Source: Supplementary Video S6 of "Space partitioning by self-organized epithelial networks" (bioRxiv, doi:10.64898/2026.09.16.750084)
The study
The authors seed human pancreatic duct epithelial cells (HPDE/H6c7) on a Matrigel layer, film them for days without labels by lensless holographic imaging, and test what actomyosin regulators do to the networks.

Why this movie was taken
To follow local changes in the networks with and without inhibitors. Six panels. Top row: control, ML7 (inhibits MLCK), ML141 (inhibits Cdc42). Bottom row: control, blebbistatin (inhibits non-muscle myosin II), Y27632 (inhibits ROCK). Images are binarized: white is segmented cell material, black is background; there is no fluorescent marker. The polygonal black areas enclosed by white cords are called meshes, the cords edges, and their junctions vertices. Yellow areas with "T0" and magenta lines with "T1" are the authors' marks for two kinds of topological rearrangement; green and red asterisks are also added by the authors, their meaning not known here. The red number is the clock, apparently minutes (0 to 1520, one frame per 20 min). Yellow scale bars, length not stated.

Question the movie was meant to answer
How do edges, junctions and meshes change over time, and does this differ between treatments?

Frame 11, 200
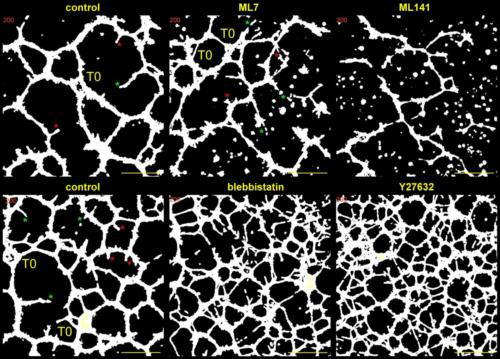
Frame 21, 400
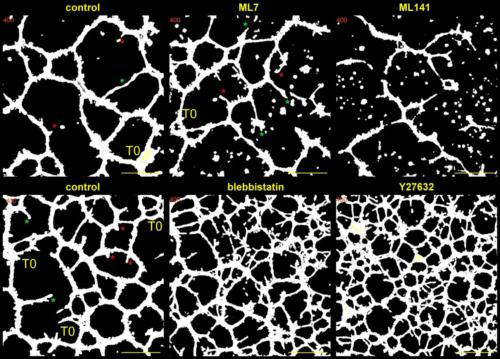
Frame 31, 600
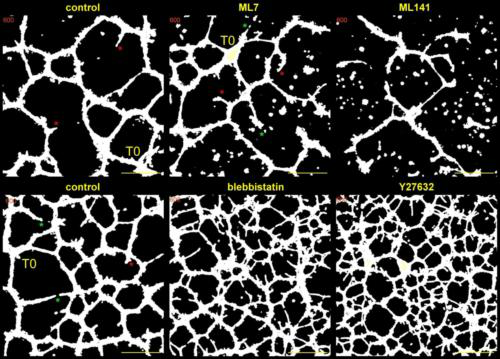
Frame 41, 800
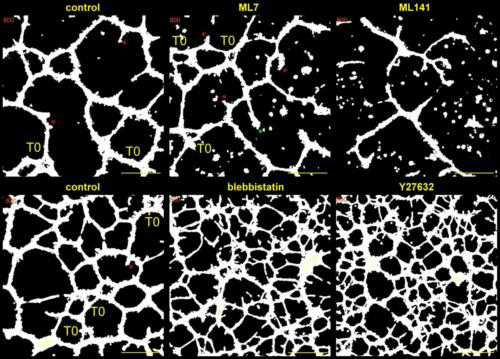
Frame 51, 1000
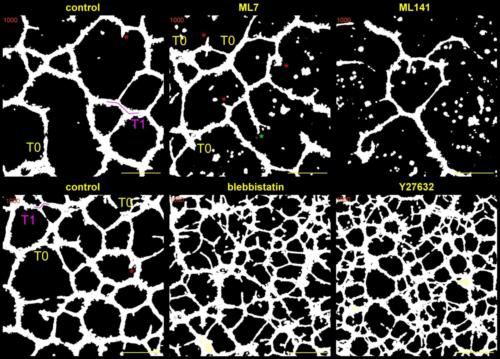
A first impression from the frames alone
An unsupported corner sharpens and moves outward, stretching its own cord. Seen: after the neighbouring edge is lost, this corner has no third cord, only a small spike. A two-cord bend under line tension should straighten. Instead it becomes nearly a right angle, shifts away from the lower vertex over many hours, and persists to the end. The vertical cord below it lengthens, thins to beads from about 860, then heals. The upward shift was judged by eye against a speck and the central junction that barely move. Inference: the corner is probably held or pulled by gel adhesion or by active cells in the spike, so this is not a foam-like network set only by cord tension.

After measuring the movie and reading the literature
Short side branches bend the cords they leave
The 'unsupported' corner in this cell network is really two successive corners, each with a small free-ended side branch; in this film cords usually bend more while such a branch is present (21 of 27) and less after it is gone (30 of 34), although many were already bent before the branch appeared.

The first reader saw a corner between two cords that should straighten under tension but instead sharpens and moves outward. The outward bow is real: 6.5 to about 16 px from the chord, with the overall angle closing from 152 to about 121 deg before reopening to about 130. Specks hold still to 1-2 px.

The description needs correction. This is not one travelling corner. The first carries the red-asterisk spike. From about frame 20 a second sprout appears higher on the left cord; by about frame 43 it is the corner and the first spike has shrunk away. The old base bends by up to 40 deg, then straightens to about 9-13; the new base bends up to 50 as its sprout grows, then eases to 37 although the sprout is longest. The 'stretched' cord is mainly this handover. Video S2 holds the same field in phase contrast. It confirms real thinning, shows no third cord, and shows the corner later absorbed into the neighbouring junction. So it was neither unsupported nor permanent.

The pattern is common in this film. The parent cord bends toward the free branch (angle below 160 deg) at 89 of 93 sites in five panels and at 75 of 78 sites elsewhere in S2, the same culture as one control. Followed over time, the bend is larger with the branch than before it in 21 of 27 nucleations and smaller after it in 30 of 34 regressions. Allowing 6 deg for measurement bias leaves 17 of 27 and 27 of 34.

Counts also speak against a simple cause. In 17 of 27 sites the cord was already bent more than 20 deg before the branch was detected, and in 20 of 34 a bend that large remained afterwards. A narrower-window version was weaker. There was no time-matched control without branches. So bends probably also attract, or outlive, branches.

What is seen is association in time. That the branch pulls and its tip is gripped by the gel is inferred; no force was measured and nothing was cut.

The source paper already reports edge nucleation, regressing and stabilizing branches, and that line tension alone is insufficient. It calls the branch points T-junctions and draws a free edge as an unopposed terminal vertex. Figures 2, 3, 5 and 6 do not measure the bend. Vertex force balance with pulling free strands is known in axon networks (PMC5478281). I score this as a new case of a known kind. Next test: cut sprouts and look for recoil of the parent cord, with beads at the tip.

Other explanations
(1) Bend first, branch second: sprouts form, or broken-cord remnants survive, at bent places. For: 17 of 27 sites bent more than 20 deg beforehand. Against as the whole story: 21 of 27 then bend further and 30 of 34 relax after loss; old and new focal sites behave oppositely. About 20% as the main cause; it very likely contributes.
(2) Passive gel friction in a moving frame: left vertex rises, lower vertex sinks, the corner lags. For: both vertices move, and the bend finally relaxes and is absorbed. General angle relaxation over hours could also lower bends after regression; I had no time-matched control without a branch. Against: a lagging corner should not bow outward 6.5 -> 16 px. About 15%.
(3) Hidden third cord: not seen in phase images; a sub-threshold process or gel fibre is not excluded. About 2%.
(4) Drift or segmentation artefact: excluded for the focal corner by specks and S2 phase images. About 1%.

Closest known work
Nearest: PMC5478281 (opened), axon-shaft zippering: three-segment vertices set by tension balance, growth-cone pull changes tension, vertices merge. Same: free-ended pulling strands and vertex force balance. Differs: single axons with shaft adhesion.
PMC6834294 (opened): contractile Matrigel patterning with cell-gel adhesion; strands break and holes merge, and the authors see no sprouting. Same: contractile cords on gel. Differs: no side branches.
Openings only, not opened: PMC4527825 (tip-cell traction model), PMC6327038 (cell-force matrix reorganization), PMC3795766 (new sprout joining a vessel gives a Y-shape).
Left as new, as far as found: the measured bend of multicellular epithelial cords at transient free branches, rising and falling with them.

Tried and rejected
Drift: too small. T0 label causing the beads: rejected, beads are in unlabelled S2 phase images. Hidden third cord: none above background. Skeleton bias: about 6 deg on synthetic cords (first version failed), too small for the static result but subtracted in judging the before/after test. First before/after test (windows within 10 frames): weak; nucleated medians 31 -> 40, 41 -> 48, 27 -> 33, 25 -> 55, and regressed down in 15 of 20. The wider windows plus blebbistatin gave the clearer result; I chose those windows after seeing a check, so it is not an independent confirmation. Inhibitor dependence: no clear difference; Y27632 gave only 3 detections and was left out.

